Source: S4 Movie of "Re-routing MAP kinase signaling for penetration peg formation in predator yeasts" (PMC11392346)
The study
Saccharomycopsis schoenii is a yeast that, when starved, can attack and kill other yeasts using a structure called a penetration peg. The authors delete signalling genes in it and film mutants and wild type with Saccharomyces cerevisiae prey.

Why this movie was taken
It shows the Sskil1 deletion mutant (lacking the single FUS3/KSS1-type MAP kinase) next to live prey, for comparison with a similar wild-type movie. Predator cells are elongated, prey cells ovoid. Prey carry histone H4-GFP, a nuclear signal used to monitor viability. Calcofluor white (CW) stains cell-wall chitin. Four rows (a-d), apparently separate examples: left, brightfield (DIC) plus GFP; right, CW plus GFP, all in greyscale. The printed clock runs 0 to 224 min, about 4 min per frame; row a is black in the last frame. Medium is minimal agar (SD in the related figure legend, CSM in the methods). Scale bars are probably 5 µm, as in the related figure.

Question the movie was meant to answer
How do Sskil1 mutant cells grow and behave near prey cells, and what happens to the prey over time?

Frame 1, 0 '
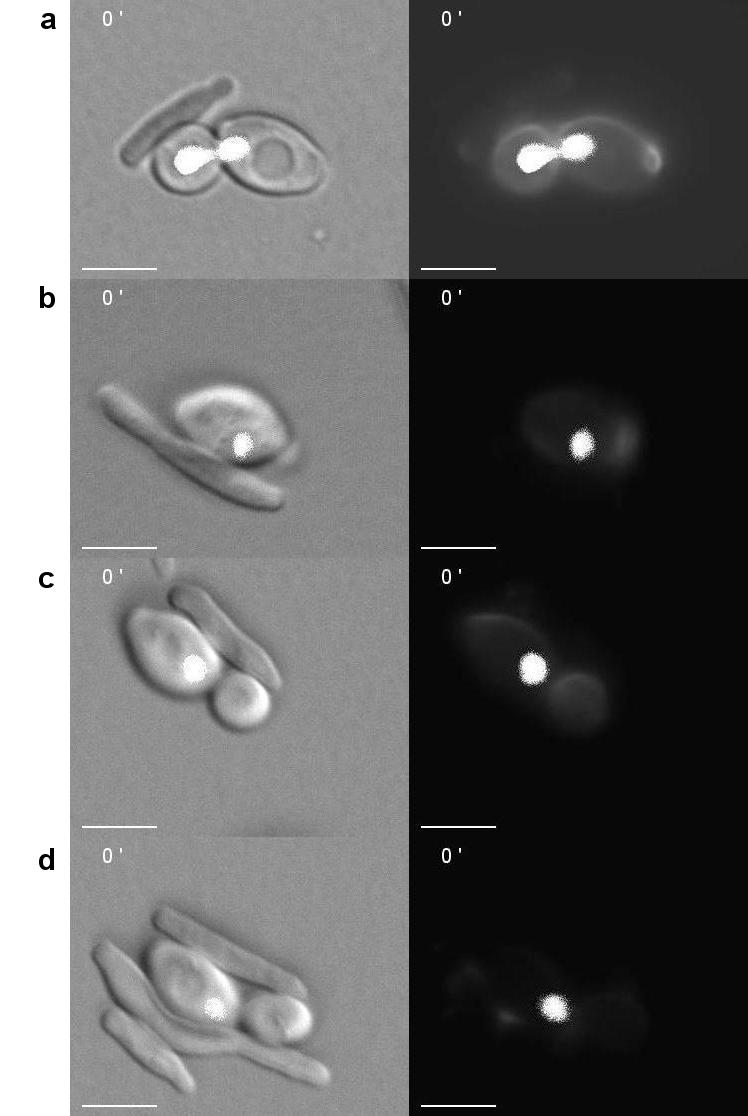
Here two yeasts meet under scarce nutrients: the slender cells are *Saccharomycopsis schoenii*, the ovoid ones *S. cerevisiae* prey. Starved wild-type *S. schoenii* is known to push a narrow penetration peg through a neighbour's wall and kill it. In other fungi, FUS3/KSS1-type MAP kinases relay outside cues into mating, filamentous growth or host invasion, so deleting *SsKIL1*, the only one here, asks whether touching prey can still trigger attack. Histone H4-GFP marks prey chromatin; a compact nucleus that keeps dividing would indicate a living cell, whereas dispersal or loss of signal would suggest death.

At the start, the prey look alive and are cycling. In row a, the prey is in anaphase, its chromatin drawn out as a dumbbell through the bud neck. In rows c and d the mothers carry large buds but single nuclei lying near the neck, as expected shortly before division. Row b's prey has one compact nucleus and perhaps a tiny bud at one end. Mutant predators already lie along the prey in every row, three around the pair in d, so contact is not what is missing. Calcofluor faintly outlines prey walls, with a brighter cap on row a's mother that is probably a bud scar. A faint spot also lies where row d's long mutant touches the mother; it could be wall chitin of either cell, and one frame cannot exclude a peg, although no projection into the prey is visible.

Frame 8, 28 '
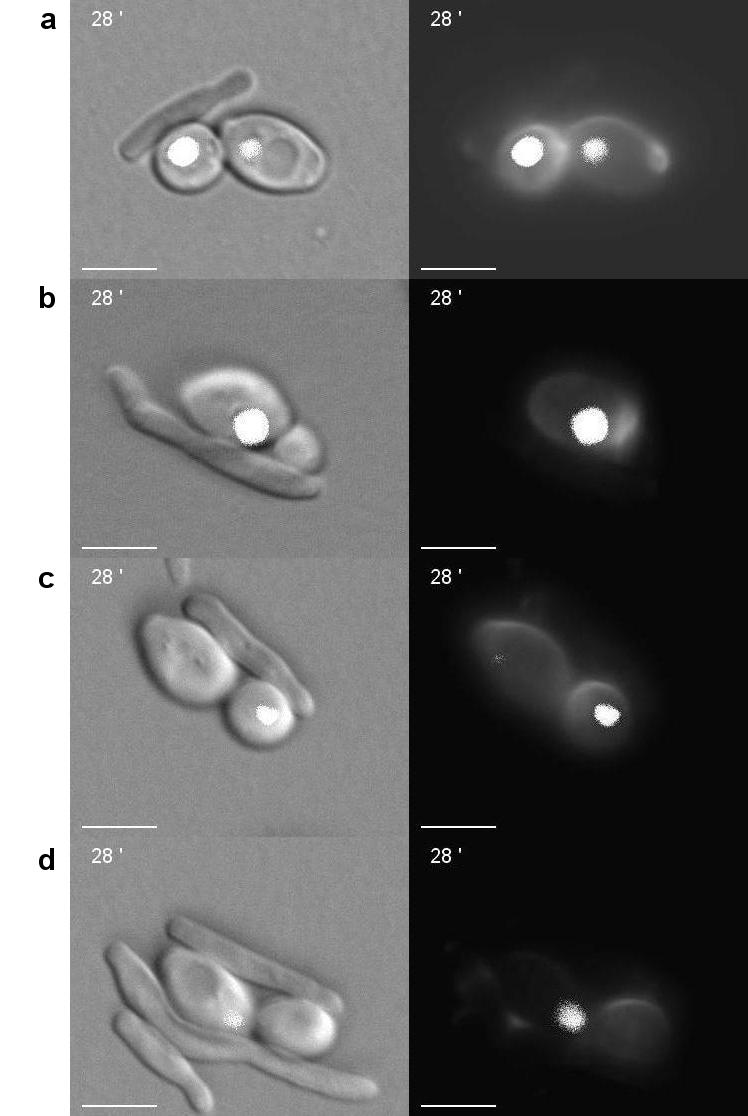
The prey keep cycling despite continued contact with mutant predators, so no killing is evident yet. In row a, anaphase finishes within 4 minutes, leaving a separate nucleus in each cell; calcofluor at the neck then brightens slightly, probably from septum chitin. Row c's prey divides its nucleus too: by 16 minutes chromatin lies at the mother's far end, and by 20 minutes a second mass is visible in the bud. Row b's bud grows clearly, confirming the tiny bud suspected earlier, while its nucleus brightens, perhaps from histone loading in S phase as well as better focus. Row d's bud enlarges, but its nucleus remains single. Brief GFP dimming reflects focus rather than death, because the cell outlines blur at the same time and compact nuclei return.

The *Sskil1* cells are growing as well: those in rows b, c and d lengthen by roughly 2 µm along or past the prey, and row a's by about 1 µm. Loss of the kinase therefore does not block elongation. No penetration peg is visible, but 28 minutes is too short to rule out a later attack.

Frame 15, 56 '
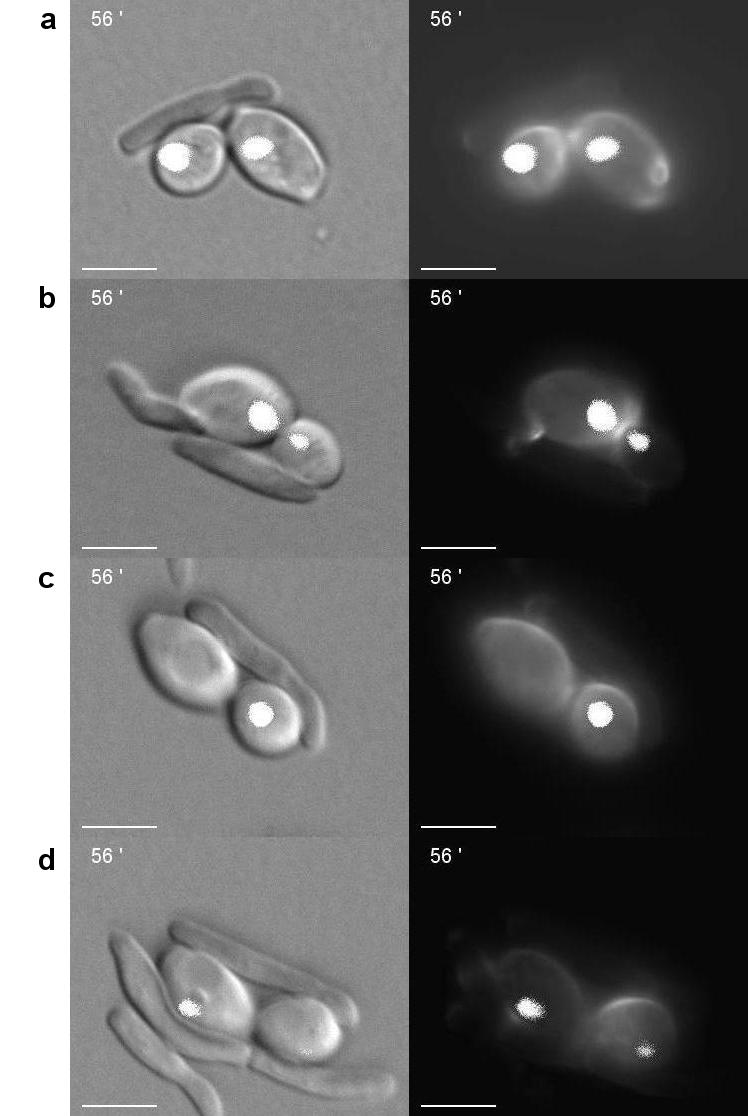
The prey keep dividing, and the *Sskil1* cells beside them now divide too, so both species are proliferating instead of one killing the other. In row d, the prey's chromatin separates between 40 and 48 minutes, leaving one mass in the mother and a fainter one in the bud. Row b's prey follows, with a second nucleus appearing in its bud at 56 minutes. Row a's cells tilt at their neck after its calcofluor signal strengthens, consistent with septum formation and loosening of the pair. Row c's mother nucleus flickers in and out, probably with focus, as its cell outline stays intact.

In row b, the mutant develops a cross-wall by about 40 minutes and has split by 48; a septum is also visible in row d's long mutant cell. Row b's new calcofluor spot lies at a freshly separated mutant end, so it is probably division-site chitin, not a peg. Row d's older spot at the mutant–mother contact has not moved or spread, and that mother has just divided its chromatin, so it is not the mark of a successful attack. Mutant tips in rows a and c extend along the prey surface without visibly entering it.

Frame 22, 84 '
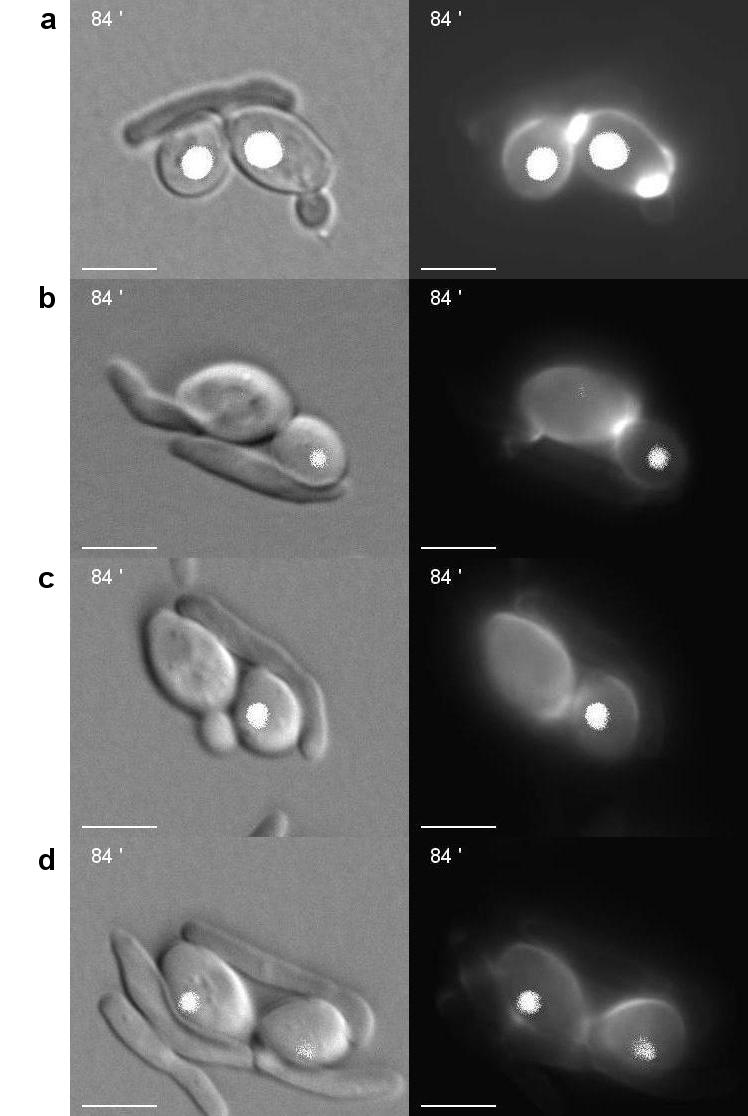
The prey mothers in rows a and c have entered a new cell cycle beside the mutant, strong evidence that they are alive. Row a's mother starts a bud around 60 minutes at the pole opposite its last daughter, near the old scar; the bud reaches roughly 2.5 µm by 84 minutes. Calcofluor already marked this spot at 56 minutes and then brightens at the bud's base, fitting a chitin ring at the new neck. Row c's mother buds beside its previous division site from about 68 minutes, so its missing nuclear signal is not death. Their daughters remain unbudded, probably because newborn yeast must grow before Start.

In row b, the separated nuclei move away from the neck while calcofluor strengthens there, consistent with septation. The mother's histone signal then fades, but its outline stays intact; focus is likely, though death is not excluded.

*Sskil1* tips lengthen by roughly 1–2 µm in rows a–c, following the prey surface with no visible peg.

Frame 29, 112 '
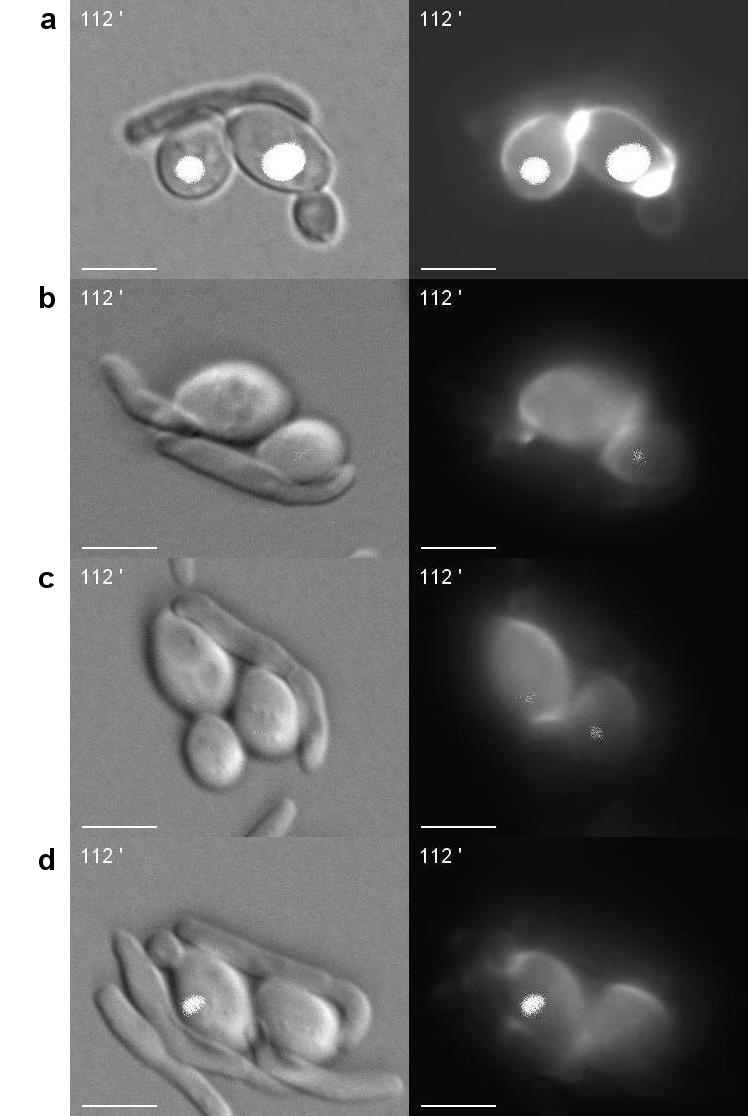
The prey mothers in rows a, c and d are now in a second cell cycle beside the mutants. Row c's bud grows fastest, from about 2.6 to nearly 5 µm long, while its mother's nucleus reappears at the new neck. This placement is typical before anaphase, when microtubules and motors draw the nucleus to the division site. Row a's nucleus also shifts toward its smaller bud and becomes oval. In row d, a small bud emerges by about 104 minutes at the pole away from the daughter, wedged between mutant cells; calcofluor brightens there from about 92 minutes, probably as chitin at the new bud site. Row b's mother may be joining them: calcofluor rises at the pole touching the shorter mutant, and a small bulge shows there from about 104–108 minutes.

The same mother regains a compact nucleus at 96 minutes, so its earlier fading was focus, not death. Later dimming in rows b–d needs the same caution, since outlines remain intact.

*Sskil1* tips advance by up to about 1.5 µm in rows a–c. Row a's follows the mother's shoulder and row b's starts to curl around the end of the prey daughter, with no visible peg. Contact appears to be tolerated rather than converted into attack.

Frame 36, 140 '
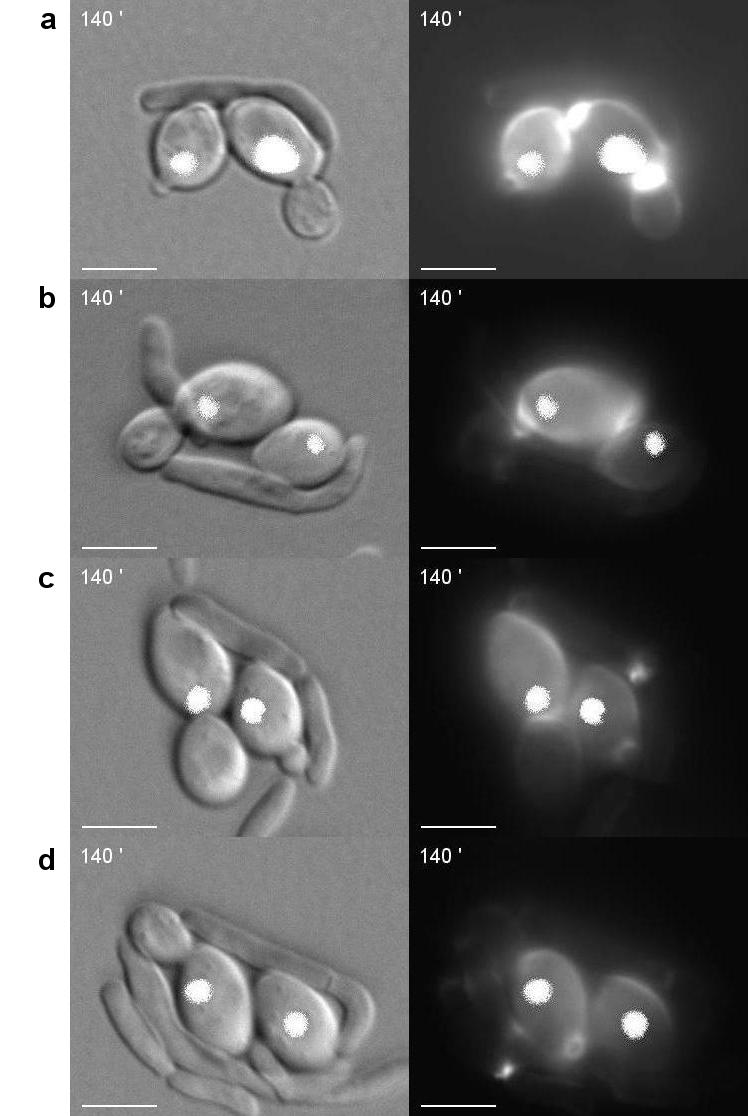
The first-cycle prey daughters are now budding too, so growth continues into another generation despite the mutant neighbours. Row a's daughter forms a tiny bud; row c's does so from about 128 minutes, with calcofluor at its base. This fits newborns having reached the size needed for Start. All four mothers are in a second cycle: row b's bud stands out clearly from about 116 minutes and reaches about 4 µm, while row d's grows to a similar size. Row b's calcofluor spot now lies at this new neck, so it may be partly prey chitin rather than only the mutant's division site.

Row c's mother nucleus waits at the neck without dividing, probably before anaphase. Both nuclei are again compact in row d, making the daughter's earlier loss of signal a focus effect.

*Sskil1* cells divide as well. Row c's mutant kinks and separates into two around 120 minutes, and calcofluor spots in rows c and d coincide with new boundaries between mutant cells, fitting septa rather than pegs. Row a's mutant, now nearly 15 µm long, bends down the mother's flank. The growing prey buds push between the mutants, and no penetration is visible.

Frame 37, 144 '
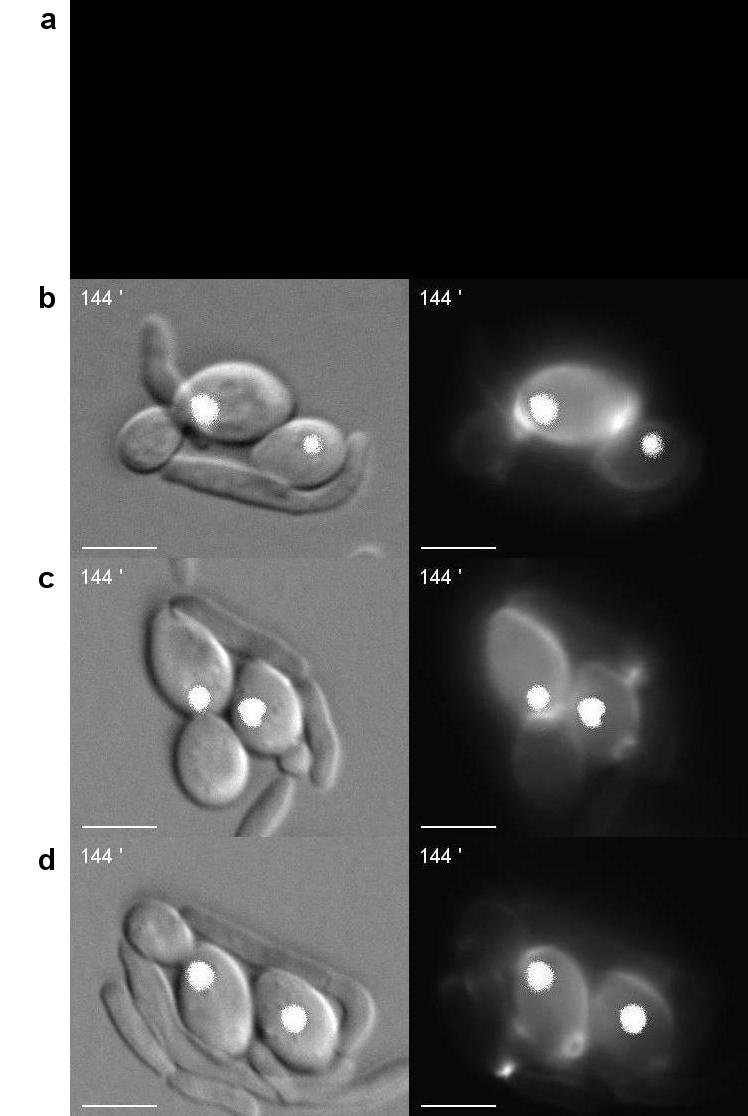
Row d's prey mother is now preparing its second division. Its nucleus moves about 1 µm in 4 minutes, from mid-cell toward the neck of the bud wedged between *Sskil1* cells, while the cell outline stays put. In budding yeast, cytoplasmic microtubules and motors position the nucleus this way, so that anaphase can send one chromatin mass through the neck. Row c's mother nucleus is still parked at its neck undivided, and row b's mother nucleus lies near its bud. Row b's chromatin looks larger and brighter, but over one frame this could simply be better focus. The mothers in rows b–d therefore all look to be heading for mitosis, although none has entered anaphase.

The *Sskil1* cells barely change: they still lie along the prey without a visible peg, and the prey nuclei remain compact. Row a has no image from here on; its prey were alive and budding at 140 minutes, and their later fate is unknown.

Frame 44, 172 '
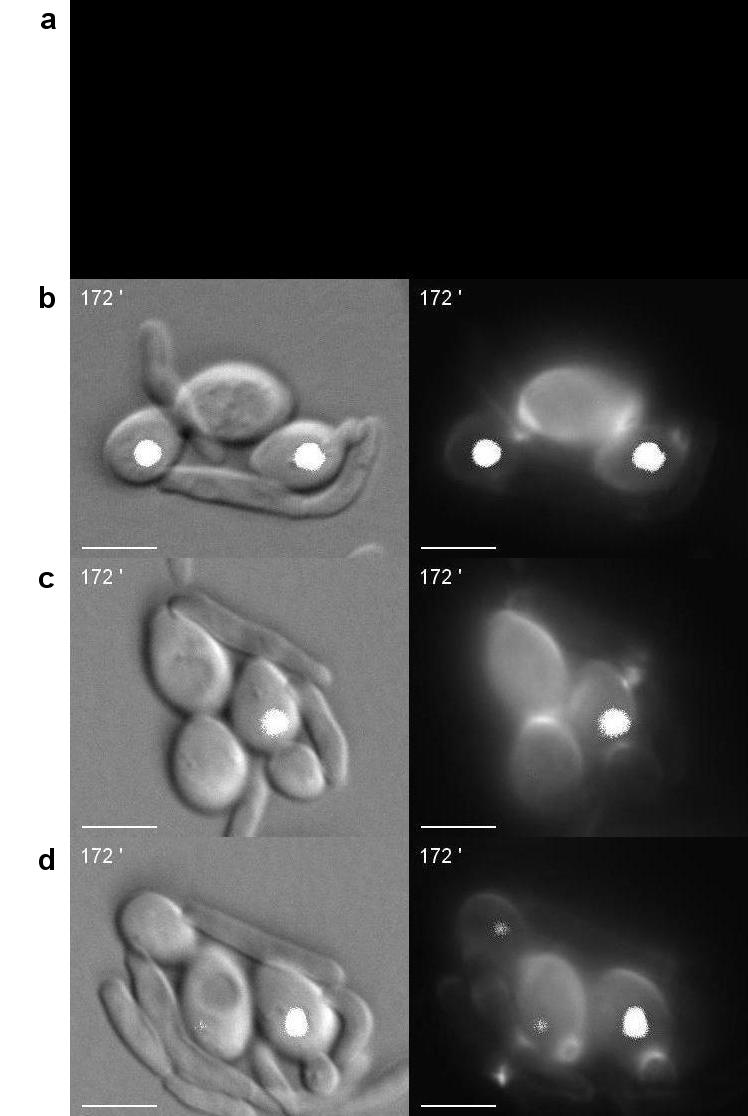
All three visible prey mothers carry out a second chromatin segregation while touching *Sskil1* cells, so their division machinery still works. Row d goes first: its nucleus leaves the neck after 144 minutes, faint chromatin lies in the bud by 152, and by 168 masses sit in the bud and at the mother's far end. Row c shows weak signals on both sides of its neck at 148; calcofluor there later strengthens, fitting septum chitin. Row b sends chromatin through the neck at about 168 and to mid-bud by 172. Its mother's sister mass is not seen, probably out of focus.

The daughters advance too. Row c's bud grows to about 3.5 µm, while row d's daughter forms a bud with calcofluor at its base. Row b's daughter probably buds against the mutant tip.

The mutants also proliferate: row c's upper cell extends nearly 2 µm, and row d's bent cell now appears divided. In row b, a rod-shaped cell, probably new growth from the shorter mutant, pushes about 2.5 µm along the underside of the prey mother by 172 minutes. It runs past the prey rather than into it, and the mother's chromatin divides meanwhile, so it behaves as polar growth, not as a peg.

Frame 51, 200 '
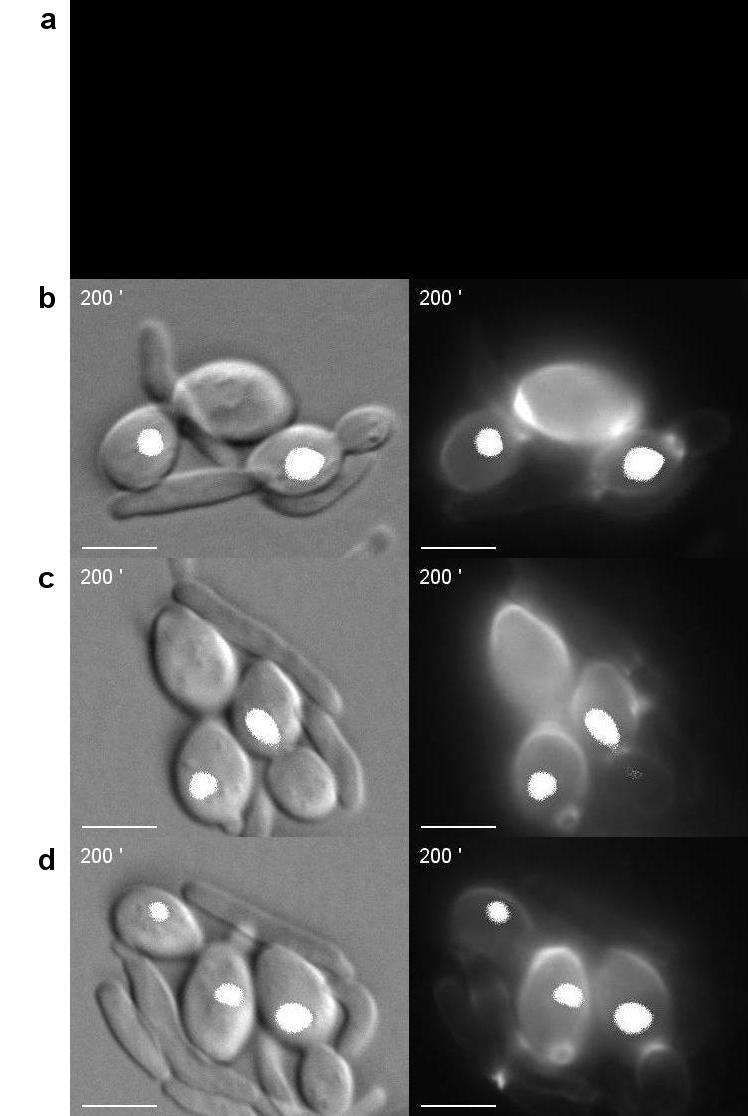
The prey lineage is expanding again, with daughters growing buds and one entering mitosis beside *Sskil1* cells. In row c, the first daughter's nucleus extends toward its neck from about 196 minutes; by 200 it is elongated, with faint chromatin in the bud, consistent with early anaphase. The mother's second bud has a compact nucleus by 192 and a tiny bud with basal calcofluor by 200. Calcofluor at its old junction dims, but this coincides with its nucleus coming into view, so a shift in focus explains it and it says little about septation.

Row b's daughter bud grows from about 2 to 4 µm, confirming the suspected budding. Its mother shows a faint compact chromatin spot at 180, on the side away from the bud that received the other mass, which fits the missing sister; it is then lost again behind an intact outline, probably with focus. Row d's daughter bud enlarges similarly, while the mother regains a compact nucleus and probably starts a third bud where calcofluor brightens.

Row b's long mutant splits abruptly between 180 and 184 minutes, and its halves pivot apart, probably as a septum releases under strain from the growing prey. The rod-shaped cell under the prey mother keeps lengthening along the wall. No peg is visible.

